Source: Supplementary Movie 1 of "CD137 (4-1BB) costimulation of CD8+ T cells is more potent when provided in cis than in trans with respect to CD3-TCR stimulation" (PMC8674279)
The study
T cells are triggered through CD3 and receive a second signal through the receptor CD137. The authors compare giving both signals on the same surface (cis) with giving them on separate surfaces (trans), using coated beads, tumour cells and mice.

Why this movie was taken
It films the bead system. Human CD8+ T cells, preactivated overnight on anti-CD3, are dyed red (CMRA) and mixed with beads at 3 beads per cell in small microfluidic wells. Beads with anti-CD3 (AF647) are blue, beads with anti-CD137 (AF488) are green, and beads with both (cis) are turquoise. Trans is a 1:1 mix of blue and green beads. Live confocal microscopy; cells were followed for 8 h. Title cards name the condition; the file opens with the cis card, and its last frame shows separate blue and green beads. Circles mark T cells interacting with beads. Scale bar 10 µm; clock printed in the image.

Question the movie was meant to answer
How do T cells meet and contact the beads in the cis and trans conditions?

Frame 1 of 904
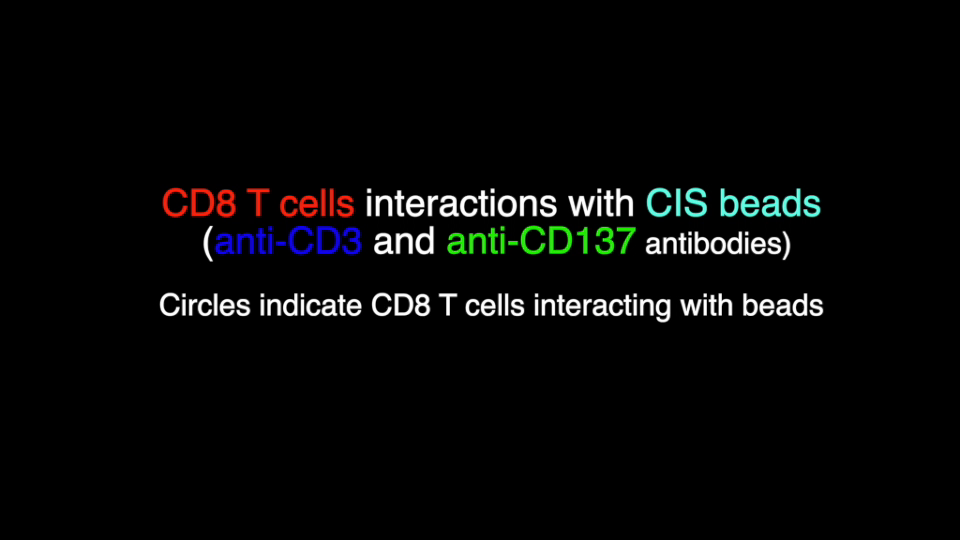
The system is a human CD8+ T cell that reads two signals through its surface. CD3, the signalling part of the T cell receptor complex, starts activation when antibody clusters it: in other work, Lck and ZAP-70 signalling raises calcium, and actin remodelling spreads the cell over the stimulating surface. CD137, a TNF-receptor family member, adds costimulation through TRAF adaptors and NF-κB, supporting survival, division and effector function. Resting CD8+ cells carry little CD137, so the overnight anti-CD3 treatment probably serves to bring it to the surface before the beads arrive.

The beads stand in for cells presenting these signals. A cis bead can engage both receptors within one contact, whereas in trans a T cell must touch two beads, together or in succession, and its receptors are engaged at separate patches of membrane. The experiment asks how motile cells find and hold beads in each arrangement; contact alone will not show how strongly either receptor signals.

No cells are visible yet: this card announces the cis condition, with anti-CD3 and anti-CD137 on the same beads, and says circles will mark interacting T cells. The cells' starting shape, motility and bead contacts therefore remain unknown.

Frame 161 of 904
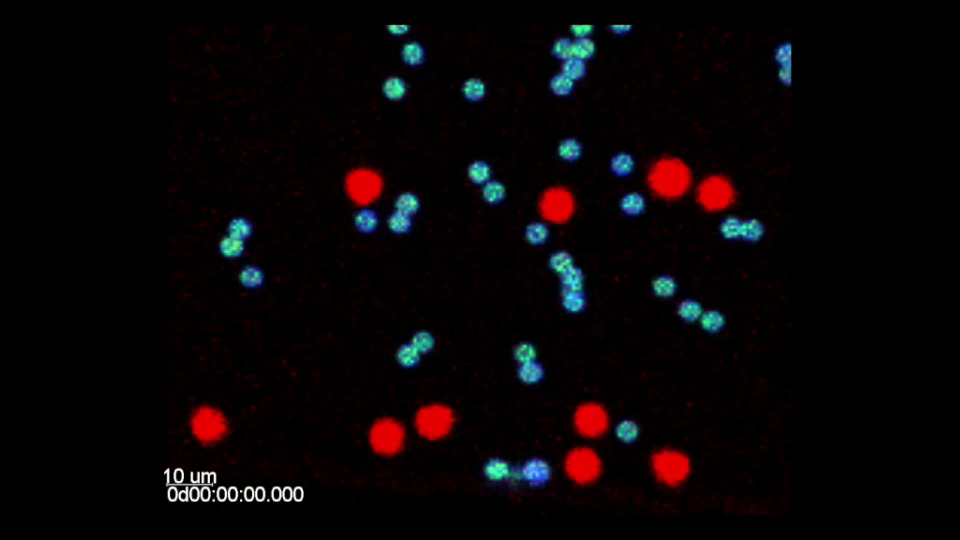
The T cells start the recording as rounded cells that have not visibly committed to a bead. All ten are near-spherical, roughly 7–8 µm across, with no leading edge or trailing uropod, the shape expected of lymphocytes that have just settled and not yet polarised their actin. CMRA fills the cytoplasm, so very thin protrusions could be missed.

Two or three cells have a cis bead within about a micrometre, but none flattens or cups around one and no circle marks an interaction. These look like chance neighbours from settling, so sustained CD3 and CD137 engagement has probably not begun, though a brief touch cannot be excluded.

The beads carry both antibody signals, in somewhat variable proportion, and outnumber cells about three or four to one. Many already sit in pairs or short chains with no cell between them, so later bead clusters alone will not prove that T cells gathered them.

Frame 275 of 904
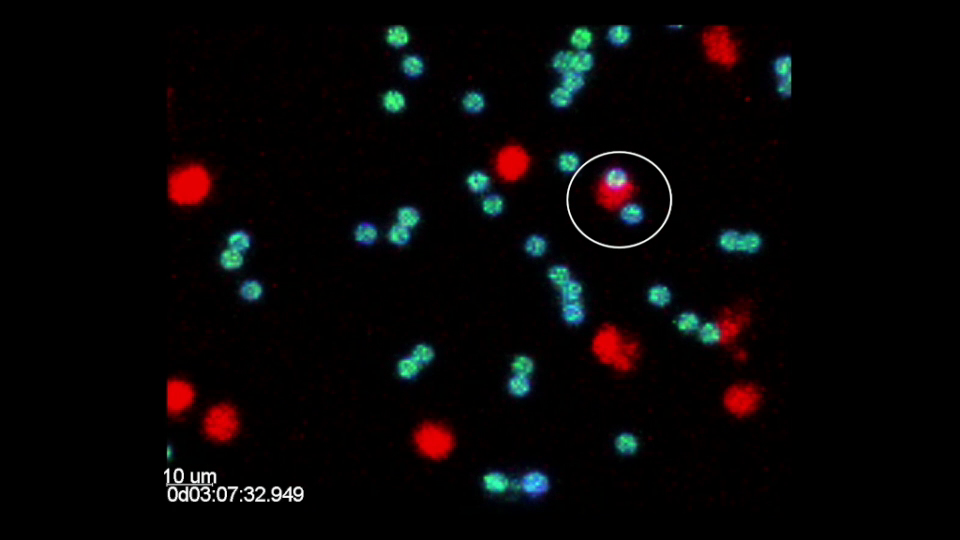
The T cells are now exploring, and some turn chance encounters with cis beads into lasting contacts. Most beads keep their positions relative to one another while the cells move among them in different directions, so contact depends mainly on cell motility. Several cells become elongated or ragged, consistent with actin-driven polarisation, though blebbing could look similar.

The cell circled from about 2 h shows the strongest hold. By about 32 min it overlaps a cis bead; over the next half hour the bead is carried about 8–9 µm with the cell, then returns, while neighbouring beads stay put. The cell remains on it through 3 h 07 min and also abuts a second bead. Anti-CD3 can arrest T-cell migration in other work [PMC2845813], so clustered CD3 probably supplies a stop signal, with CD137 engaged in the same patch; whether the bead is cupped or merely overlain is unresolved.

A second, uncircled cell docks on the end of another bead pair at about 1 h 40 min and is still against it, dim and ragged since about 2 h 50 min. Contacts around the bead pair circled first last less well: cells come alongside on and off until about 2 h 40 min, but none remains now. Touching a cis bead therefore does not guarantee retention.

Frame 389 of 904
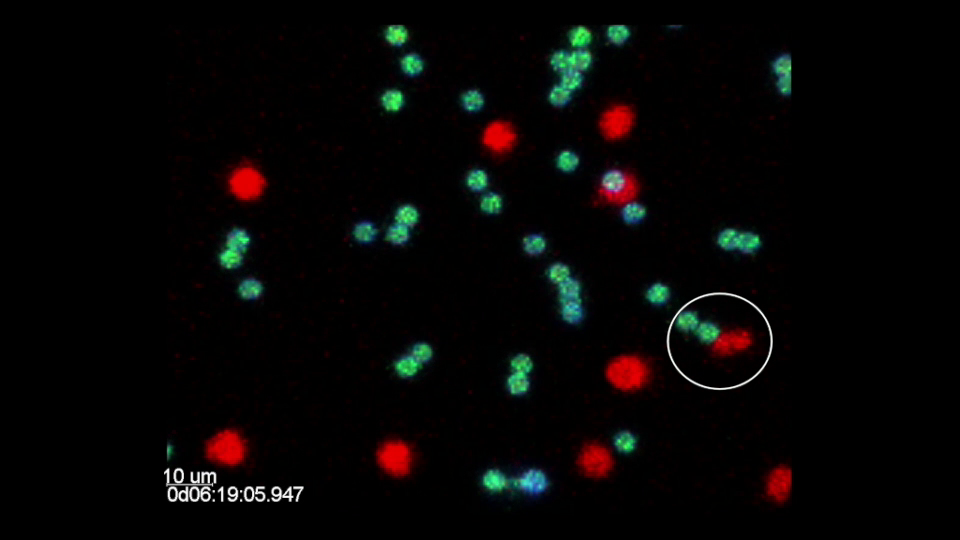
Two T cells now hold cis beads for hours while the others keep wandering, so retention rather than encounter seems to be the limiting step. The first cell still overlaps its bead at 6 h 19 min, where CD3 and CD137 could be engaged together, although contact does not reveal signalling.

The newly circled cell behaves differently. It has been against its bead pair since about 1 h 40 min, long before the circle marks it. Its body swings below, around and beside the bead, stretching into dim lobes before gathering into a shorter, elongated form, while the bead pair stays put. This suggests a tethered cell with active cortical actin and myosin, its lobes perhaps joined outside the focal plane. Blebbing from stress or early death remains possible, though regathering argues against simple fragmentation.

The unattached cells are mostly round yet still change position. One comes alongside the same bead pair near 5 h 43 min and has moved off by 6 h 19 min, so proximity does not ensure capture.

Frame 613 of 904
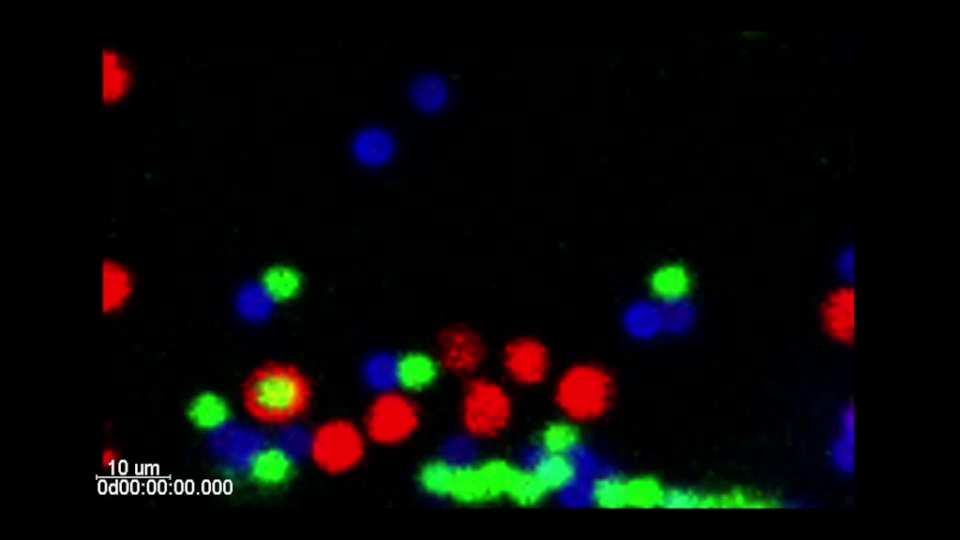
The cis recording closes with one stable hold and one doubtful one. The first T cell still overlaps its bead in the last cis frame, at 7 h 59 min, so that contact has lasted about seven and a half hours. The other cell draws out into two dim bodies by 7 h 19 min, about five and a half hours after it docked. The bodies swing from one side of the bead pair to the other together, flank the end bead near 7 h 43 min, then part again. Their joint movement favours a link outside the focal plane, but the persistent gap weakens the earlier argument against fragmentation, so the cell may be dying.

A new trans sample then starts at time zero; its circles mark cells judged to meet both bead types, simultaneously or in sequence. Its T cells are round and unpolarised, as the cis cells were. One overlaps an anti-CD137 bead, but whether it grips it or merely lies above or below it is unclear.

CD3 and CD137 ligands now sit on separate beads, yet many of these beads already touch. One T cell could therefore reach both from one place, probably through separate membrane patches. Cells and beads crowd toward one side, so encounter rates cannot be compared directly with cis.

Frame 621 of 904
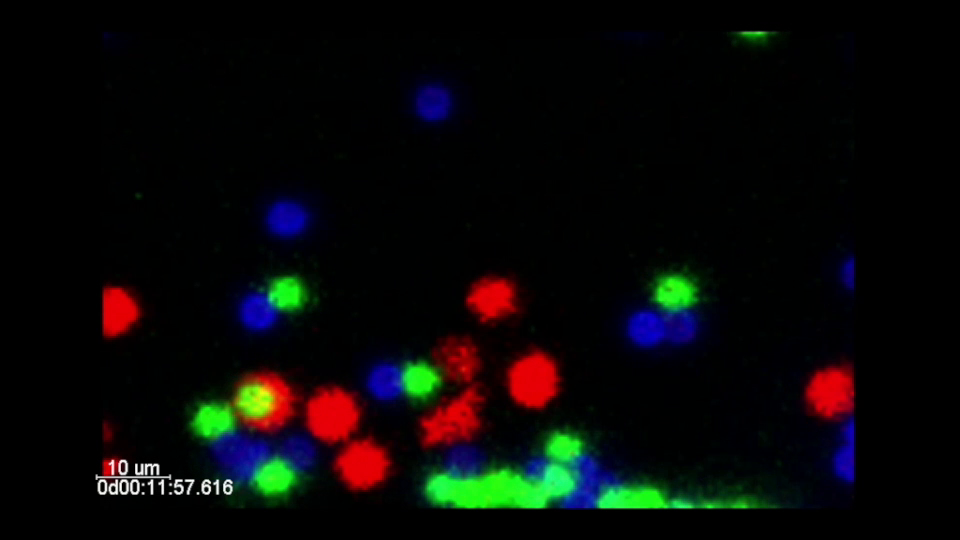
The trans T cells have started to leave their settled, rounded state within 12 minutes, and their bead contacts so far are mostly brief. One cell near the central anti-CD3/anti-CD137 bead pair lengthens against the anti-CD137 bead by 4 min, then becomes angular and lies apart from it by 12 min. Actin-driven shape change is likely, and the touch did not become a hold. A round cell beside the same pair has also moved off.

The cell overlapping an anti-CD137 bead is the exception: cell and bead shift a few micrometres the same way, and the bead moves toward the cell's edge. Attachment is plausible. Anti-CD3 beads lie close to its border, so it may reach both ligands, though CD3 engagement is not shown.

An isolated anti-CD3 bead travels about 15 µm with no visible cell, probably by flow or rolling. Bead displacement alone, including the earlier cis example, is therefore weaker evidence of T-cell pulling.

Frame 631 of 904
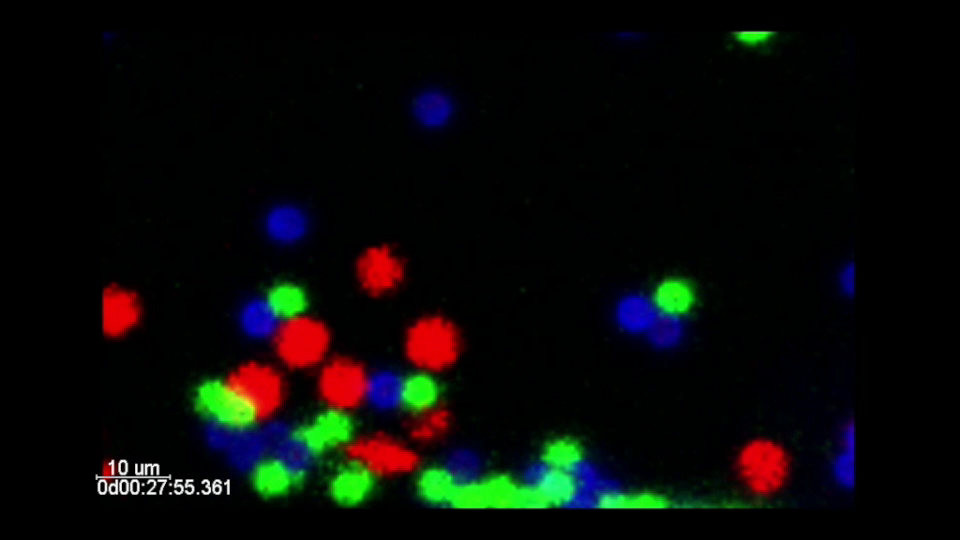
The trans T cells are now sampling several beads, and mixed bead pairs let some reach both ligands at one site. One round cell migrates to the anti-CD3/anti-CD137 pair above the cluster, abuts it by 24 min and is still there at 28 min. A second overlaps anti-CD137 beads near 20 min, leaves them, then reaches the anti-CD3 bead of the central pair by 28 min. That path could deliver the two signals in succession, but neither contact proves receptor triggering. A third cell touches that pair's anti-CD137 bead near 24 min and has moved off 4 min later.

Cells travel in different directions while most bead pairs barely move, favouring active motility over shared flow. The longest hold continues: the first cell still overlaps its anti-CD137 bead, now at its margin beside another such bead, so attachment remains plausible.

The angular cell and its dim neighbour shift together below the central pair and keep changing shape. They may be lobes of one motile cell or a blebbing, damaged one.

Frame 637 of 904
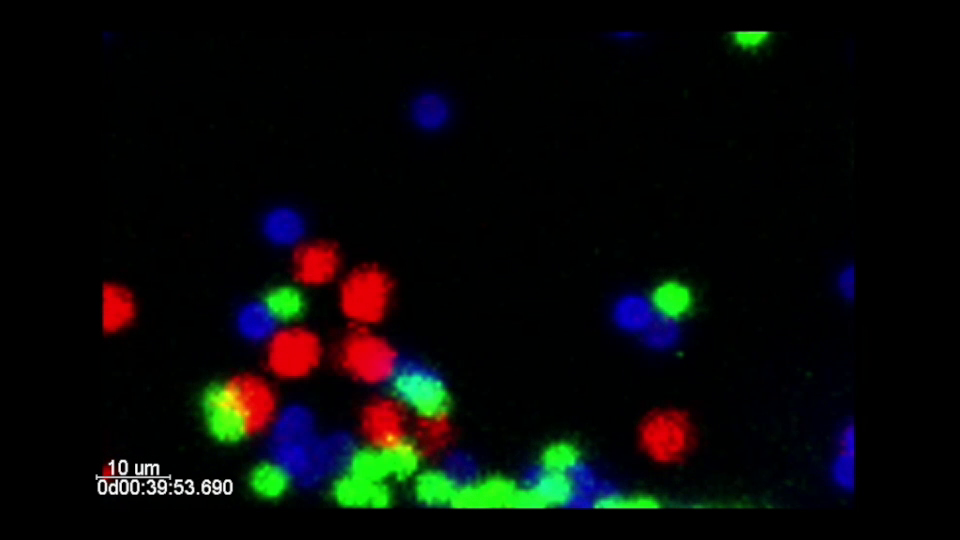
The trans T cells are still exploring, but some anti-CD3 and anti-CD137 contacts now last and carry beads along. The cell at the central mixed pair has kept its anti-CD3 contact since 28 min. By 40 min it has shifted and slightly overlaps that bead, which has swung onto its anti-CD137 partner. This suggests adhesion with cortical pulling or pushing, and offers CD3 engagement with the CD137 ligand close by.

The cell at the upper mixed pair meets both ligands at once: at about 28–36 min it lies against or within half a micrometre of each bead. By 40 min it remains close to the anti-CD3 bead but has backed about 1 µm off the anti-CD137 bead. The pair barely moves, so access is clearer than grip.

The longest-held cell keeps its two anti-CD137 beads as they pivot along its side, strengthening the case for attachment. Neighbouring anti-CD3 beads shift several micrometres away from it between 36 and 40 min, while isolated beads barely move, so local cell forces are more likely than general flow. Three unattached cells travel roughly 9–14 µm, one becoming two-lobed at 32 min before rounding, consistent with active crawling. The angular cell now touches anti-CD137 beads; its brief apparent join to the dim body favours one lobed cell, without excluding damage.

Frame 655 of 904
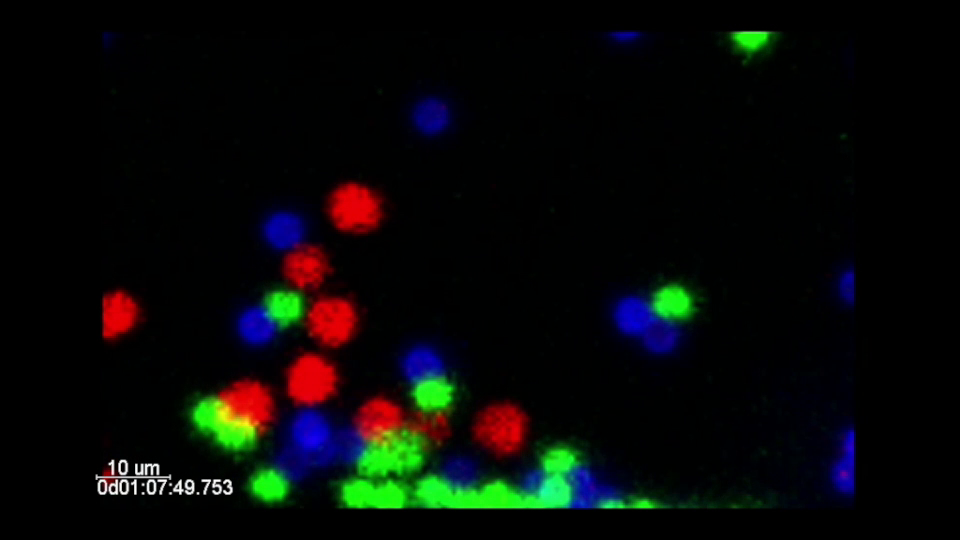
The trans T cells exchange partners more than they lock on, so their exposure to the two ligands looks patchy. The cell at the central mixed pair lets go of its anti-CD3 bead between 44 and 48 min, so the contact I called lasting held only about 20 min. It then crosses to the upper pair and now lies beside the anti-CD137 bead there. Another cell hovers between that same bead and a lone anti-CD3 bead, close enough to touch each in turn.

The cell already at the upper pair stays longer. It keeps within about 2 µm of both ligands from 24 min to 1 h 04 min, repeatedly touching the anti-CD3 bead, then moves down to a separate anti-CD3 bead by 1 h 08 min. Some 40 min of access to both, followed by CD3 alone, is thus possible without a fixed grip.

The longest-held cell keeps both anti-CD137 beads past 1 h as they swivel around its edge, so CD137 binding may help hold it, though nonspecific adhesion remains possible.

The angular cell overlaps the central pair's anti-CD3 bead at 52 min. The pair shifts about 3 µm toward it, then back beyond its start by 60 min, while other pairs stay put, suggesting local cell forces. A cell from the open area crawls over 20 µm to near this pair, then lingers without a clear hold.

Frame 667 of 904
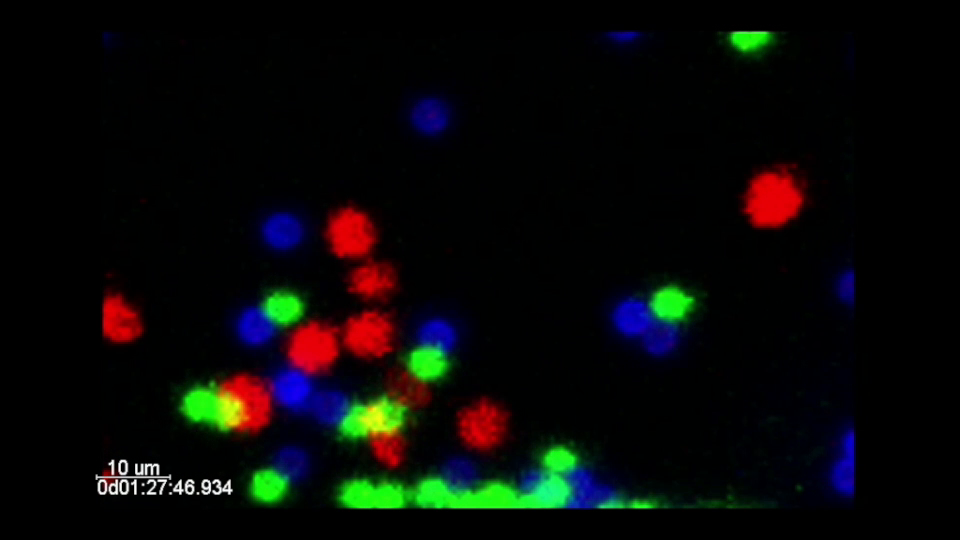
The trans T cells still search beads one at a time, but two contacts now look mechanically active. The cell above the anti-CD3 cluster moves about 6 µm toward the upper mixed pair, and one anti-CD3 bead follows. By 1 h 16 min the cell lies between that bead and the pair, so both ligands are within reach at separate membrane patches. A gap opens at 1 h 24 min and closes 4 min later, suggesting an intermittent grip or a thin unseen tether, with chance re-contact also possible.

The angular cell ends up on the opposite side of its two anti-CD137 beads, which have shifted about 5 µm. The central mixed pair shifts too, while the upper pair and distant beads stay put, favouring local cell forces over flow. Damage to this ragged cell remains possible.

The longest-held cell keeps its swivelling anti-CD137 beads. Two others leave the upper pair without a hold, and a new cell arrives in open space, perhaps settling from above, touching no bead.

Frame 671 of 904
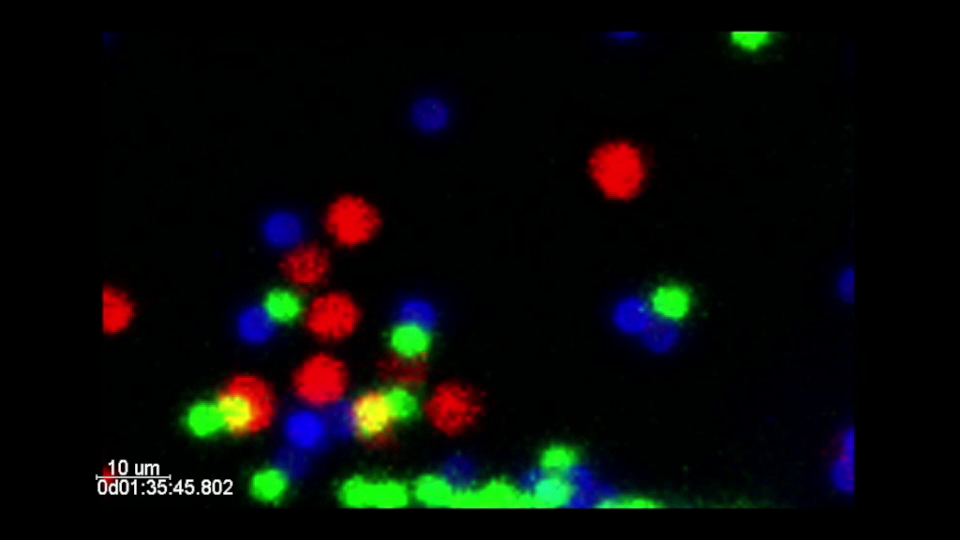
The anti-CD3-holding cell now gives the better evidence of a grip. Between 1 h 28 and 1 h 32 min it backs about 4 µm away from the upper mixed pair, and its bead moves about 5 µm the same way, staying close to the cell through 1 h 36 min. Coupled movement out and back makes chance re-contact less likely, though pushing or an unseen tether remain possible. Its access to the anti-CD137 bead is lost, so dual exposure was again temporary.

Two other cells move in toward that pair's anti-CD137 bead and come close to touching it.

The central mixed pair and the dim body beside it shift together by 3–4 µm, suggesting attachment. Nearby, the angular cell's overlap passes from one anti-CD137 bead to the other as both slide about 2 µm; damage remains possible. The longest hold persists.

The new cell travels about 21 µm in 8 min while staying round, so it may be crawling or drifting. Distant beads stay put, arguing against strong flow at their level.

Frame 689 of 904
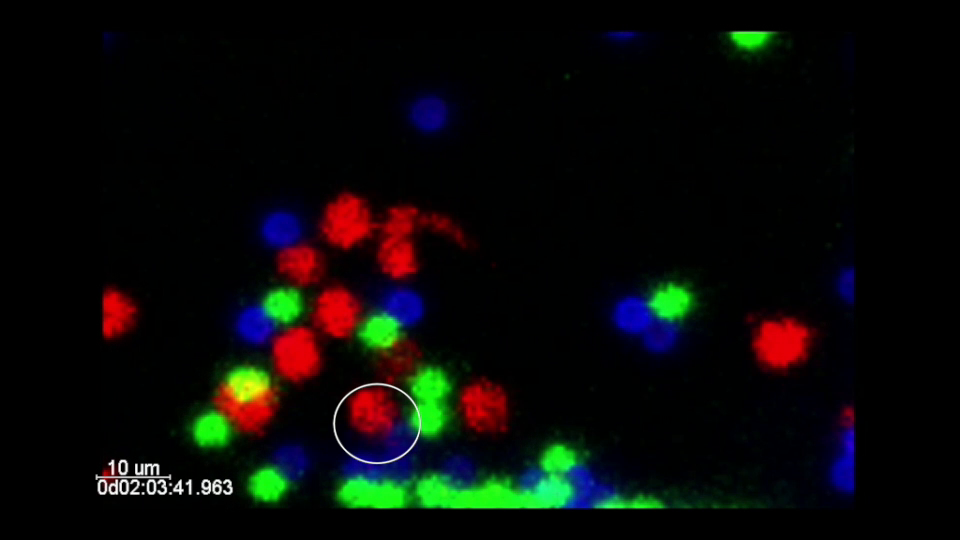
The angular T cell appears to trade its anti-CD137 contact for an anti-CD3 one. At 1 h 39 min it overlaps both bead types, so dual engagement was possible, but by 1 h 59 min it has emerged rounded and separate from the two anti-CD137 beads. The circle marks it 4 min later against a dim anti-CD3 bead, with the anti-CD137 beads still a few micrometres off. Regathering into one round body argues for reversible actin-driven shape change over fragmentation.

The anti-CD3 grip noted earlier proves temporary: by 1 h 44 min cell and bead have separated in opposite directions. The longest hold persists, but its two anti-CD137 beads have moved apart around the cell, perhaps carried by cortical flow.

The new cell travels straight to the T cells above the central pair, slows, and by 2 h 04 min is narrow and two-lobed with a thin process about 7 µm long. This favours crawling over drift, though a membrane tether or blebbing is possible.

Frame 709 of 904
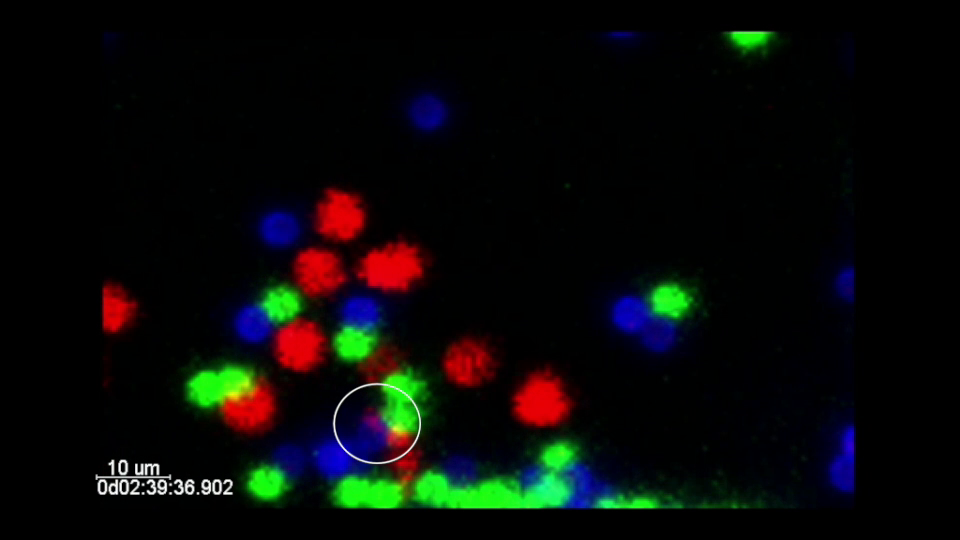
The circled T cell now gives the clearest trans contact with both ligands. At 2 h 12 min it leans over the anti-CD3 bead and also overlaps an anti-CD137 bead, then re-rounds while staying with the anti-CD3 bead. By 2 h 32 min it is squeezed between them, overlapping each at a different edge, and by 2 h 40 min it is a thin, bent body. CD3 and CD137 could thus be engaged together through separate patches, so the earlier "trade" was temporary. The anti-CD137 pair shifts about 4 µm toward it, consistent with cortical pulling; blebbing or damage remains possible.

The longest-held cell's two anti-CD137 beads regather on one side, so attachment persists but moves over its surface.

Elsewhere contacts stay brief. One cell bridges the upper and central pairs at 2 h 08 min, reaching an anti-CD137 bead on one side and an anti-CD3 bead on the other, then leaves. Another, crawling about 30 µm in 20 min, comes within about 1–2 µm of the anti-CD3 side of a mixed trio at 2 h 24 min and continues without stopping; no contact is resolved, so this is a near miss rather than a failed hold. The cell with the thin process regathers, favouring reversible protrusion over fragmentation.

